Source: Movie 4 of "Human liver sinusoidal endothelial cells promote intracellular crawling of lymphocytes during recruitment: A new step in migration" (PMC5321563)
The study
The authors grow primary human hepatic sinusoidal endothelial cells (HSECs), isolated from liver tissue, as a monolayer in a flow chamber, perfuse human lymphocytes over them, and study how the lymphocytes cross the endothelium.

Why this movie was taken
To watch the endothelial cells live while lymphocytes interact with them under flow (shear stress 0.05 Pa). The HSECs were stimulated with TNFα and IFNγ. They were prelabelled with CellTracker CMFDA (green, cytoplasm). The lymphocytes were prelabelled with CellTracker BMQC, but that signal is omitted here, so they are present and not directly visible. It is the same sequence as Movie 3, which shows both signals. Single-panel confocal time-lapse, 30 frames; the frame interval, total duration and scale are not given.

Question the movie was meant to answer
Does the distribution of the endothelial cytoplasm change over time while lymphocytes are on the monolayer, and if so, where and how?

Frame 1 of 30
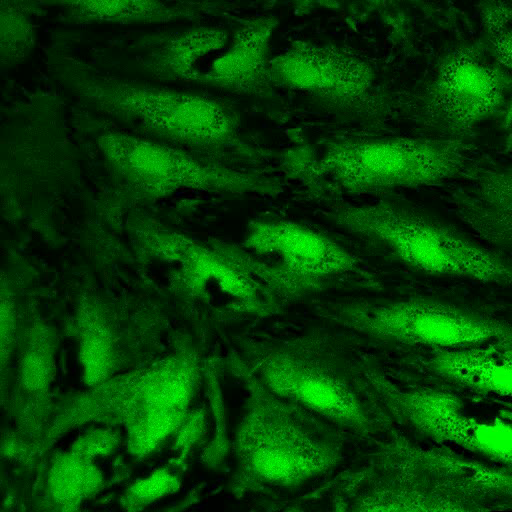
Hepatic sinusoidal endothelial cells line the liver's low-flow blood channels and decide which lymphocytes enter the tissue. Here TNFα and IFNγ mimic inflammation; in other work on such cells at this same shear, lymphocyte adhesion depends on endothelial ICAM-1 and VCAM-1 and on lymphocyte CXCR3, the receptor for IFNγ-induced chemokines [PMC3994510], and some lymphocytes then go through an endothelial cell rather than between two [PMC6681381]. Passage through a cell would require its cytoplasm to be pushed aside, which the CMFDA, trapped inside cells after esterase cleavage and thiol binding, should reveal as local dye loss.

At the start, the endothelial cells are spread and mostly spindle-shaped, many of them roughly aligned. Dye is strongest over the thick nuclear region and fades into thin, overlapping margins. Many small round spots around the nuclei exclude it, probably vesicles, vacuoles or lipid droplets. Larger voids indent several cell bodies, including a curved one beside a nucleus near the top and a sharp notch in the cell next to the central one. The lymphocyte channel of this same sequence (Movie 3) places a lymphocyte in each of these two, so cytoplasm is already displaced around arrested or crawling lymphocytes when recording begins. Whether they sit within the cell, beneath it or against it cannot be read from one plane.

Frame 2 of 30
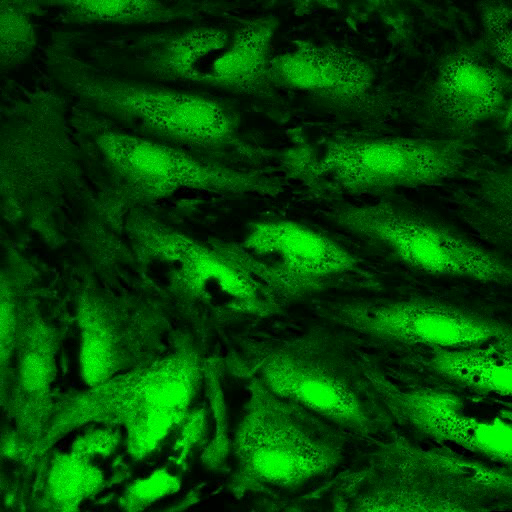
The endothelial monolayer is essentially holding its shape over this first interval. The cells stay spread, and both the curved void beside the upper nucleus and the notch in the cell next to the central one persist in place. The lymphocyte channel of the same sequence shows their occupants almost unmoved, so these lymphocytes are arrested or crawling slowly rather than being carried by the flow.

One local change is in the next cell beyond the curved void, whose margin near the nucleus now has a small indentation where the edge was smoother. A third lymphocyte lies exactly there in that channel, so it is probably starting to press on the thin cytoplasm; the dent would need to persist or deepen to count as entry.

The cells at the lower left look brighter and more finely textured, but their outlines barely move and the opposite corner of the field dims slightly. CMFDA is not newly made by the cells, so this is probably a tilt or shift of the focal plane, not cytoplasm flowing in.

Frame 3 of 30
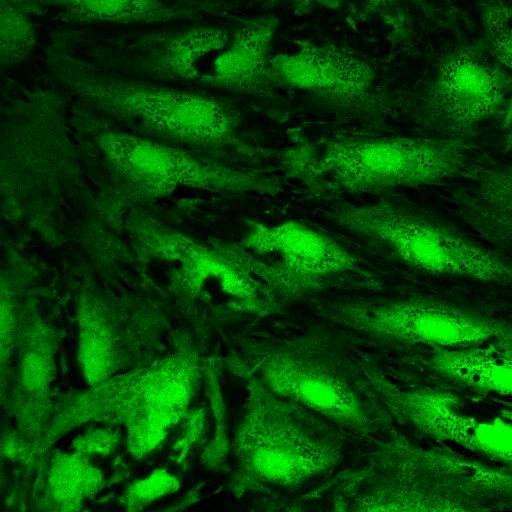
The endothelial cells are rearranging cytoplasm locally while the monolayer as a whole stays put. In the central cell, the arm extending from the nuclear region narrows, and its upper margin changes from a broad lobe to a pointed tip with a new indentation behind it. The nuclear region stays where it was, so this is a change in the cell's edge rather than migration. The lymphocyte channel of the same sequence shows lymphocytes gathering along this upper margin and overlapping the indentation, which makes pressure from them a better explanation than spontaneous actomyosin retraction.

In the neighbouring cell, the notch beside the nucleus becomes rounder and slightly wider, with a dense curved rim of cytoplasm around it. A lymphocyte fills it, so the cytoplasm is probably being pushed back by that body; an enlarging vacuole does not fit.

The curved void beside the upper nucleus and the indentation in the next cell both persist without clearly deepening, each with a nearly stationary lymphocyte in it. The lower-left cells dim again with unchanged outlines, supporting the earlier view that their brightening was optical rather than cytoplasmic flow.

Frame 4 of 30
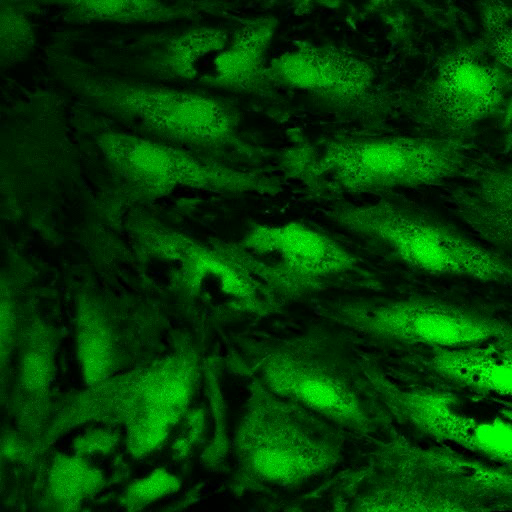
The endothelial cells keep their positions, and the clearest activity is still at the edge of the central cell. Its arm has lost the pointed tip and the indentation behind it, leaving a smoother, blunter upper edge, while the pocket beneath the arm, next to the nucleus, remains. In the lymphocyte channel of the same sequence, the lymphocytes now lie stretched along the whole of that upper edge, while the pocket beneath holds none. The edge is therefore probably being reshaped as lymphocytes shift against it, with the cell's own actin-driven spreading perhaps helping it to smooth out. The empty pocket is a reminder that some dye-poor places are simply thin cytoplasm or gaps.

In the neighbouring cell, the lymphocyte-filled notch keeps its dense rim of cytoplasm and does not clearly widen further. The curved void beside the upper nucleus also persists around its lymphocyte.

The lower-left cells dim and lose fine texture together without changing outline, which points to focus rather than loss of cytoplasm.

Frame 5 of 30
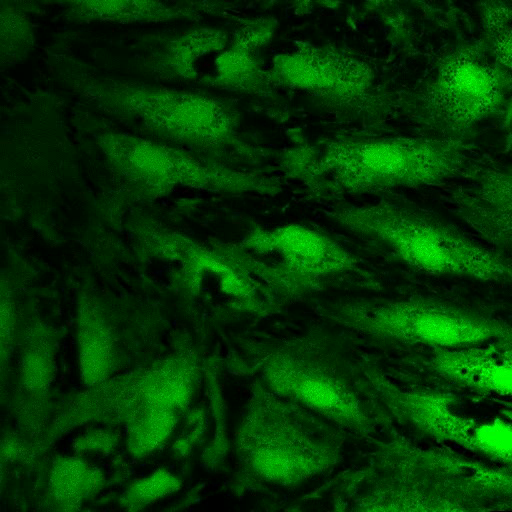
The endothelial cells are now losing cytoplasm locally at several separate margins while their nuclear regions stay put. The clearest change is in the upper cell beside the curved void. A dim band now separates its nuclear region from its upper arm, and a dark gap opens on its far side, toward the next cell. The lymphocyte channel of the same sequence shows a second lymphocyte advancing into this border, over both the band and the gap, while the first still fills the curved void. The nucleus is thus flanked by two lymphocytes, and cytoplasm is thinned or displaced on both sides.

The central cell's arm narrows again, with the indentation behind its tip returning under the lymphocytes lying along it. The neighbouring notch becomes squarer and cuts into its dense rim. In the large lower-left cell, a new indentation divides the bright body into two lobes, again where a lymphocyte has climbed along its lower border.

The dimming is concentrated toward the lower left while the opposite corner keeps its brightness, which suggests a focal tilt rather than bleaching; it would not explain these local shape changes.

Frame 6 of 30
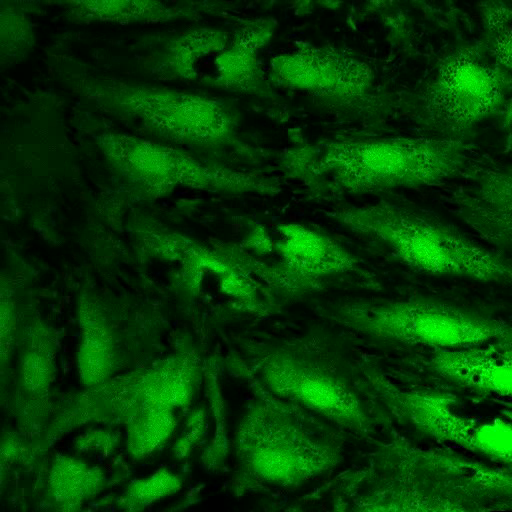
The central cell's arm is now cut through by a lymphocyte: a dark gap separates its dye-filled tip from the nuclear region, where a dim bridge joined them one frame earlier, and the lymphocyte channel of the same sequence shows one of the lymphocytes from the arm's upper edge extending down into that gap. The tip stays in place instead of being drawn toward the nucleus, so cytoplasm has been displaced rather than the arm retracted. Dye in the area under the lymphocyte falls to about a third of that beside it, so the body lies in the same plane as the cytoplasm it excludes. Dye absence alone cannot show a transcellular pore, because a very thin cytoplasmic layer above or below it could remain.

The large lower-left cell's indentation deepens into a rounded notch between its two lobes, with a lymphocyte reaching into it. That cell is brighter again, so general dye loss does not explain the change.

The neighbouring notch and the curved void in the upper cell persist almost unchanged around their lymphocytes, so cytoplasm is excluded stably there while it is actively displaced elsewhere.

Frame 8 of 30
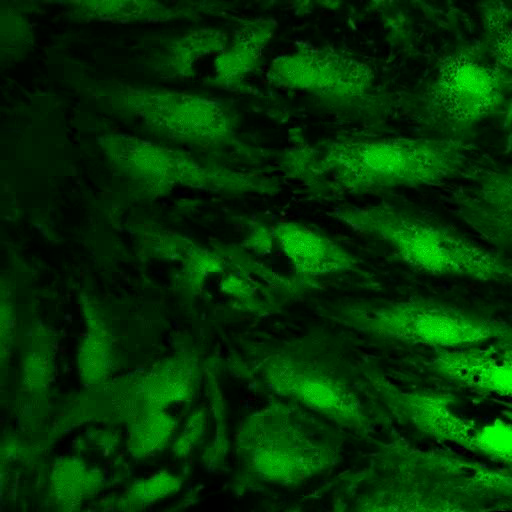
The central cell's cytoplasm is being displaced at a moving site as a lymphocyte crawls through the position of its arm. The gap first spreads as a crescent along the nuclear region, then shifts to its lower side, while the indented upper edge fills back in. The void travels about its own width with cytoplasm recovering behind it, and in the lymphocyte channel of the same sequence one elongated lymphocyte fills it throughout, so a fixed vacuole or simple retraction is excluded here. Whether it moves inside the cell or in a fold beneath it remains open. A companion lymphocyte leaves the arm's upper edge and crawls away toward the next cell.

In the large lower-left cell, the notch enlarges step by step into an oval pocket between the two lobes around the front of another lymphocyte. The slender cell above it is newly indented along one side, so its broad upper end narrows to a taper where lymphocytes crawl up the gap beside it.

The upper cell's arm rejoins its nuclear region as the second lymphocyte there moves on along the border, while the curved void persists. The neighbouring notch stays, and its dense rim shortens as its lymphocyte pushes into it. Widespread dimming on this side is probably optical.

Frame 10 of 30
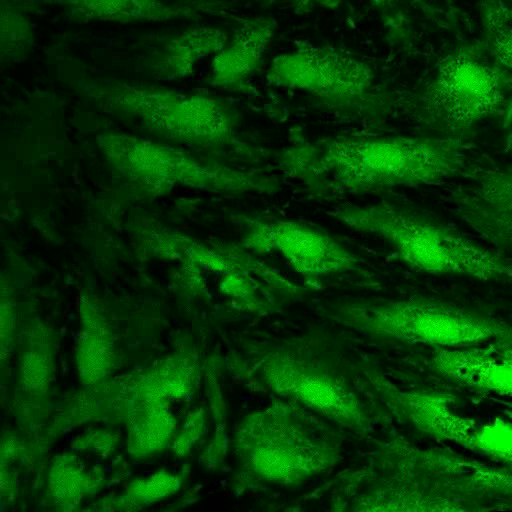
The central cell's cytoplasm is closing behind the crawling lymphocyte. The arm that had been cut off rejoins the nuclear region first, and the void then stretches along the cell's lower margin, away from the arm, into an elongated pocket that the same lymphocyte still fills. Because dye returns at the old site as the lymphocyte advances, the severed arm was reversible displacement or thinning, not lasting damage. Dye under the lymphocyte stays at about a third of that beside it, so it keeps excluding cytoplasm from this plane as it moves.

In the neighbouring cell, the dense rim over the notch flattens into a narrow oblique strip, cut off from the dense body as the resident lymphocyte reaches between them and the notch becomes more triangular. In the large lower-left cell, the oval pocket turns irregular and cuts upward into the upper lobe, where cytoplasm concentrates along its edge; a lymphocyte's front lies in it.

The curved void in the upper cell narrows slightly as its lymphocyte begins to shift toward the lower border. The broad brightening is probably optical, since most outlines hold.

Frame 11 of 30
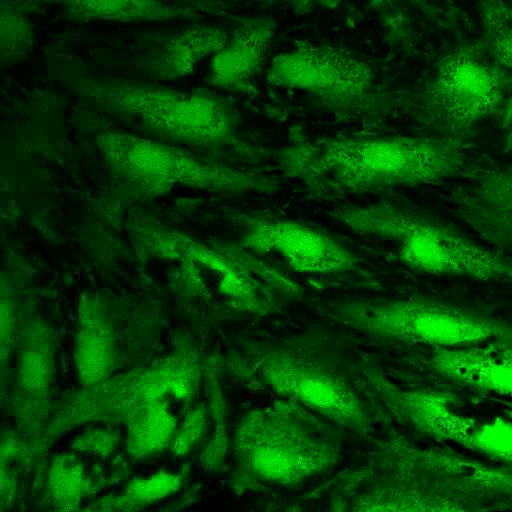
The endothelial cells are refilling cytoplasm where lymphocytes move on, while one displacement deepens. In the cell next to the central one, the oblique strip and the dense body, separate one frame ago, are now joined, closing a continuous rim around two sides of the triangular void. The lymphocyte inside hardly changes position, so the cytoplasm has probably flowed or spread back around it once it withdrew from between them.

Along the central cell's lower margin, faint dye returns to much of the elongated pocket, and the lymphocyte channel of the same sequence shows the lymphocyte sliding out at the pocket's far end. The slender cell regains its broad upper end after the lymphocyte beside it has moved away, so its tapering was reversible, and the upper cell's curved void narrows further as its occupant shifts.

The large lower-left cell behaves differently: its pocket burrows farther into the upper lobe, leaving bright cytoplasm hooked over it, with a lymphocyte's front at the blind end. That directional deepening fits lymphocyte invasion of the cytoplasm, but does not show a completed crossing.

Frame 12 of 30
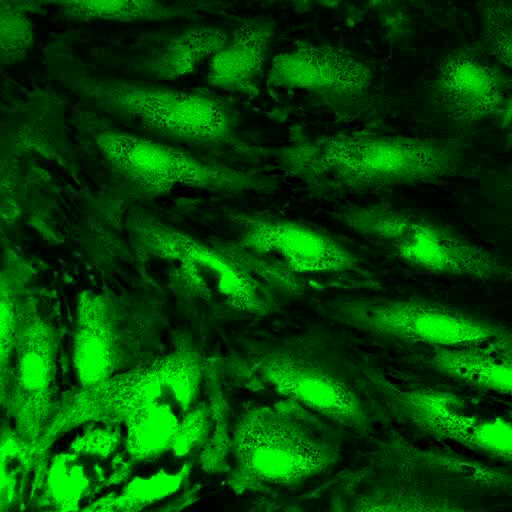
A newly arrived lymphocyte is indenting the cell to the right of the central one. That cell was smooth where its upper arm meets the nuclear region; a ragged notch now bites in there, nearly separating the two. The lymphocyte channel of the same sequence identifies the cause: a lymphocyte that had lain beside the central cell's arm has crawled across the space between the cells and now sits in the notch. Its arrival, rather than local retraction, explains the sudden loss of dye.

In the large lower-left cell, the lymphocyte-filled pocket narrows into an oblique channel reaching into the upper lobe. The cytoplasm hooked over it now extends down the channel's outer side, so the cell is partly enclosing the lymphocyte rather than simply losing ground. Beside the central cell, the triangular void lengthens along its still-continuous rim around its own lymphocyte. The lymphocyte that cut the central cell's arm has slipped off that cell's lower margin.

The lower-left cells brighten strongly as those at the far upper side dim, a tilt of focus that says nothing about cytoplasm; only the outline changes count.

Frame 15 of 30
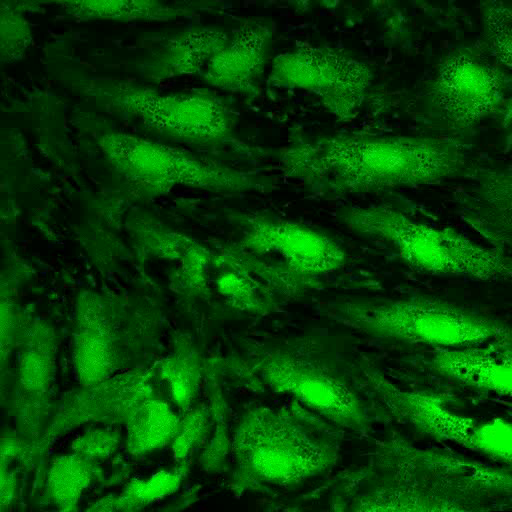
The endothelial cells are refilling cytoplasm behind voids that move with their lymphocytes. In the cell to the right of the central one, the notch spreads along the upper margin away from the arm as the lymphocyte crawls that way; the arm then rejoins the nuclear region, leaving a dark slit farther along that edge around the lymphocyte. In the upper cell, dye fills the long-lasting curved void because its lymphocyte has moved out, and a larger gap opens just beyond, at the border with the cell below, around that same lymphocyte. The void was therefore never a fixed vacuole.

Beside the central cell, the rim over the triangular void thins, fragments and breaks as the lymphocyte inside turns and pushes through it, isolating the nuclear region as dye returns to part of the old void. In the large lower-left cell, the channel forks like the front of its lymphocyte, then cuts through the cytoplasm hooked over it, nearly splitting the upper lobe. These are displacements by lymphocytes; without depth, none proves that one has crossed to the other side.

The late lower-left dimming is probably optical.

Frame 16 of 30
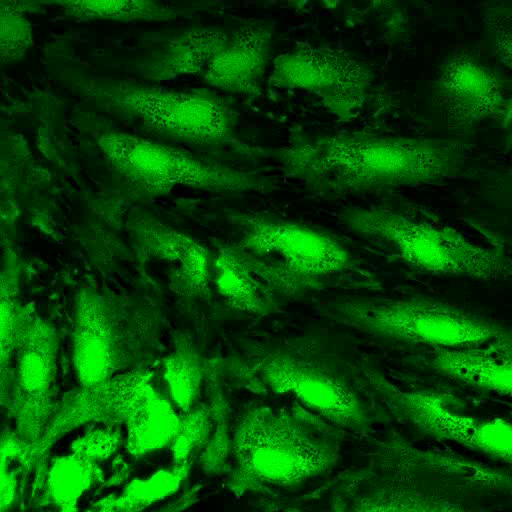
The endothelial cells are refilling cytoplasm at several margins while a lymphocyte's channel through the large lower-left body opens fully. It now runs straight through, with the lymphocyte stretched along it, leaving the upper lobe a smooth, tapered body with its own dense centre. The two lobes may be two overlapping cells, with the lymphocyte prising their border apart, or one cell tunnelled by it. The lymphocyte earlier advanced in a blind-ended pocket with dye-filled cytoplasm on both sides, which favours passage through cytoplasm, but the sharp outline of the upper lobe keeps both readings open.

Beside the central cell, the isolated nuclear region regains a tongue of cytoplasm on its upper side, and the fragments of its former rim merge or clear, leaving a narrow gap to the dense body where its lymphocyte is squeezing out toward the upper margin. In the upper cell, the gap at its lower border narrows a little around its lymphocyte. Such quick refilling fits transient displacement, not lasting injury.

The strong lower-left brightening, opposite to dimming in the far upper cell, is probably focal.

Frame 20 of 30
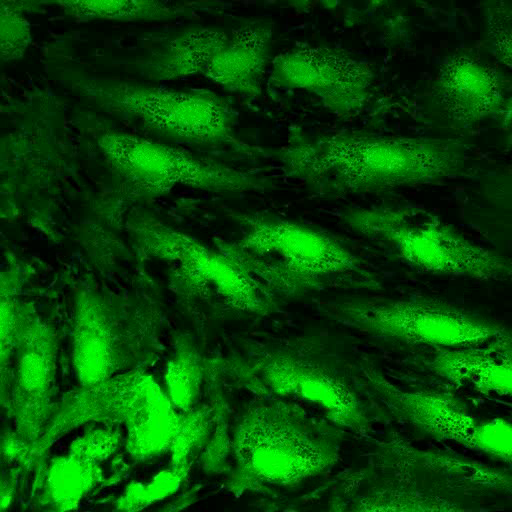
The endothelial cells are repairing old displacements while crawling lymphocytes make new ones, so cytoplasmic exclusion is transient and mobile. Beside the central cell, the gap between the nuclear region and the dense body narrows to a slit and then closes, restoring one smooth spindle, as its long-resident lymphocyte squeezes out over the upper margin.

In the cell above the rounded bottom cell, the notch first cuts between arm and nuclear region. The arm then rejoins as the void lengthens beneath the nucleus, with one lymphocyte moving along in it, the sequence already seen in the central cell. The cell to the right of the central one fills its slit as the first lymphocyte rounds up beyond its far edge, then abruptly gains a lobed void near its first notch. This is a different lymphocyte: the one that had cut the central cell's arm has crossed the space between the cells and entered here, so cells are visited in succession.

The upper cell's lower border gap reopens around its lymphocyte. The gap in the large lower-left body also persists because a lymphocyte still lies in it, shifted toward its upper end; persistence therefore does not tell whether this is a cell–cell border.

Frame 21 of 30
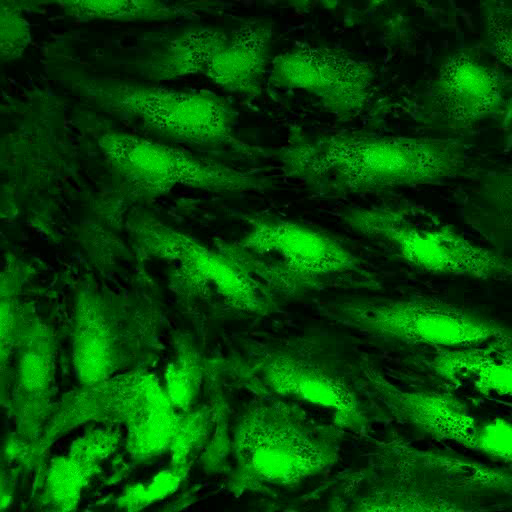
The endothelial cells are losing cytoplasm at several margins at once, while their nuclear regions stay put, and each loss has a lymphocyte in it in the lymphocyte channel of the same sequence. In the cell to the right of the central one, the lobed void deepens toward the nucleus, and cytoplasm stands out as a shoulder on its far side. In the cell above the rounded bottom cell, the void moves farther along the lower margin with its lymphocyte, past the nucleus, leaving a blunt tail of cytoplasm beyond it.

At the right edge, a lymphocyte climbing out of the space between two cells pushes into vacuole-rich cytoplasm, so that an irregular cavity opens among the separate round vacuoles beside a nucleus. A second lymphocyte lies in the widening gap between the bright cell below and its neighbour, so that gap probably reflects a body wedged at the border more than spontaneous junctional retraction.

The lower-left cells dim with nearly unchanged outlines, probably a focal effect, and the channel between the two lobes begins to close from its lower end as its lymphocyte withdraws upward.

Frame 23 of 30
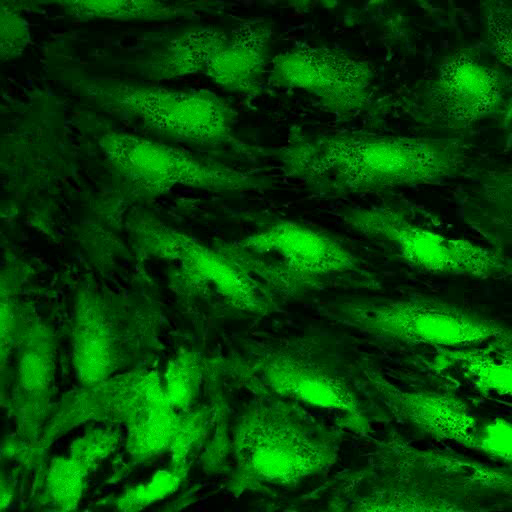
The endothelial cells are again refilling cytoplasm behind lymphocytes that travel along their edges. In the cell to the right of the central one, dye returns above the nucleus while the second lymphocyte passes to the far side and cuts down the shoulder there. It follows the path of the first, so two different lymphocytes have used the same margin in turn. In the cell above the rounded bottom cell, the void keeps advancing past the nucleus and thins the blunt tail to a faint remnant.

The right-edge cell loses the most cytoplasm: its cavity spreads stepwise until only ragged strands link the arm to the nuclear region, following a lymphocyte that crawls right through this site. The small round vacuoles stay apart from it, so vacuole fusion is not the cause.

The central cell's blunt arm narrows to a taper. The lymphocyte that left the neighbouring cell has crawled across and now lies along this arm's upper margin. The long-lived gap in the large lower-left body partly closes as its lymphocyte slides out at the upper end, so cytoplasm can spread back there.

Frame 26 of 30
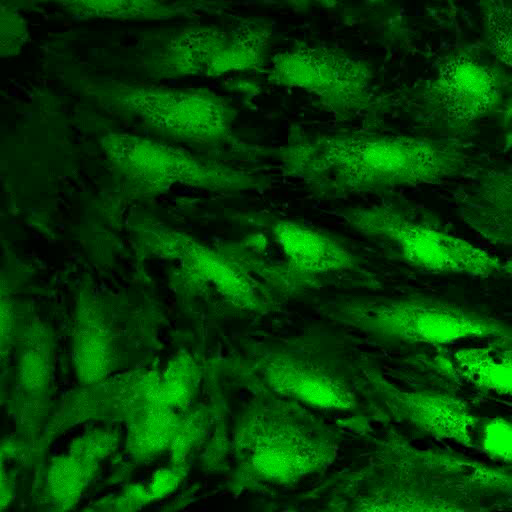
A lymphocyte is moving from one endothelial cell into another, and the cycle of displacement and refilling repeats at sites used before. The central cell's arm is cut through again: its upper margin is indented first, then a curved void opens between tip and nuclear region and widens, leaving the tip as an isolated island. The lymphocyte channel of the same sequence shows that the body in this void is the one that spent the first half of the movie in the neighbouring cell. It is not the lymphocyte that made the first cut, so a weak spot that retracts by itself is no longer needed to explain the recurrence. Its broad front leads and a narrow, brighter rear trails, the polarity expected of a crawling lymphocyte.

In the cell to the right, the void runs out along the far upper edge with its lymphocyte, which leaves the cell, and cytoplasm then restores a smooth taper.

The upper cell's lower border opens into a dark band where its lymphocyte pushes under the bright nuclear region, flattening it and stranding a cytoplasmic fragment. The right-edge cell regains a continuous, though vacuolated, body as its lymphocyte passes on to the border with the next spindle cell, so its severe loss was largely reversible. The general lower-left dimming is probably optical.

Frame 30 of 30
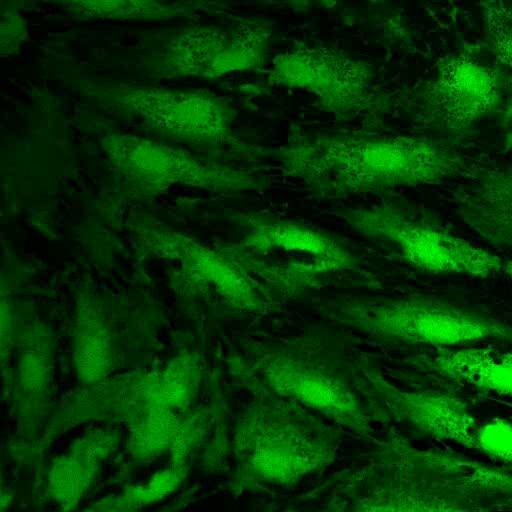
A lymphocyte works deep into the central cell's body, the interval's clearest sign of intracellular crawling. The void leaves the cut arm, moves in beneath the nuclear region and becomes an elongated pocket, with the flattened nuclear region above and a thin strip of cytoplasm below, and the lymphocyte channel of the same sequence shows it filled by the lymphocyte that came from the neighbouring cell. Dye there is about a third of that beside it, whereas another lymphocyte lying on the spindle cell below the right-hand cell leaves the dye under it unchanged. Being over a cell is therefore not enough; this one shares the plane of the cytoplasm. One plane still cannot separate a body inside the cell from one pressed deeply into it from below.

Elsewhere the endothelial cells mostly recover. The right-edge cell merges with its separated fragment; its small round vacuoles remain, distinct from the travelling void. The cell above the rounded bottom cell regains its tail after its lymphocyte has left. The upper cell's lower border stays open, with its lymphocyte still wedged there.

Overall, cytoplasm is displaced around crawling lymphocytes, at margins and beside nuclei, and usually returns once they pass. No completed crossing is shown.

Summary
Sinusoidal endothelial cells control lymphocyte entry into the liver. CMFDA stays in the cytoplasm, so local dye loss shows where it is thinned, displaced or withdrawn. Lymphocytes are invisible in this movie, but the recording of the same sequence with their signal (Movie 3) shows where they were.

The cells held their positions while voids formed, travelled and refilled, and nearly every void examined held a lymphocyte. One lymphocyte cut the central cell's arm at frame 6, crawled along its lower margin by 10, left, and entered the cell to the right at about 20, leaving by 26. Another had already indented that cell at 12. A third filled the neighbouring cell's notch from the start, squeezed out by 20, crossed to the central cell, cut its arm again at 25–26 and lay beneath a flattened nuclear region by 30. Cytoplasm usually returned after each passage. In the large lower-left body a lymphocyte bored a channel, open by 16 and largely closed by 30; whether that is one cell or two overlapping cells is unsettled.

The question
Yes: endothelial cytoplasm is redistributed locally, repeatedly and mostly reversibly, beside nuclei, in cell arms and at borders, where lymphocytes are. About 90% of the newly dye-depleted area lay on or beside a lymphocyte, against about 10% expected by chance, and most refilled areas had just held one. This identifies lymphocytes as the main cause, rather than vacuoles or spontaneous retraction. With TNFα alone (Movies 1 and 2), the same measurements found no new voids and almost no dye loss under lymphocytes covering a similar area, so the response goes with added IFNγ, although these are single representative recordings. The best example is the central cell: cut arm (6), moving void (8–10), second cut (26) and enclosed-looking pocket (30). In other work, lymphocytes move directly from one sinusoidal endothelial cell into the next, an IFNγ-dependent route called intracellular crawling [PMC6681381]; the third lymphocyte's path fits it. Without depth or a membrane marker, passage inside the cell, as opposed to a deep fold beneath it, and completed crossing remain unproven. Broad brightness changes were focal: the lower-left and the opposite corner changed in opposite directions.

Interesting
1. Nuclear regions flatten beside lymphocytes in the central cell (30) and upper cell (26–30). The nucleus may yield to a passing lymphocyte. I am moderately sure of the flattening, but CMFDA does not outline the nucleus. Image a nuclear dye, lamin and lymphocytes in three dimensions.

2. Different lymphocytes used the same places in turn: the central cell's arm (6, 25–26) and the right-hand cell's upper margin (12–16, 20–25). These may be preferred routes, perhaps with local ICAM-1 or weak cortical actin, or the first passage may ease the next. I am confident of the reuse, not of its cause. Track more lymphocytes with live actin and ICAM-1 reporters and compare reuse with random paths.

3. Contact alone does not displace cytoplasm. From frame 13 to 30 a lymphocyte lay on the spindle cell below the right-hand cell, yet dye beneath it stayed about the same as beside it, while lymphocytes in the central cell cut dye to about a third or two fifths. That lymphocyte is probably above or below the cytoplasm, and either it or this endothelial cell may lack what entry needs. I am confident of the contrast, not of the reason. Image in depth with a membrane marker, then stain the same cells for adhesion molecules and IFNγ response.

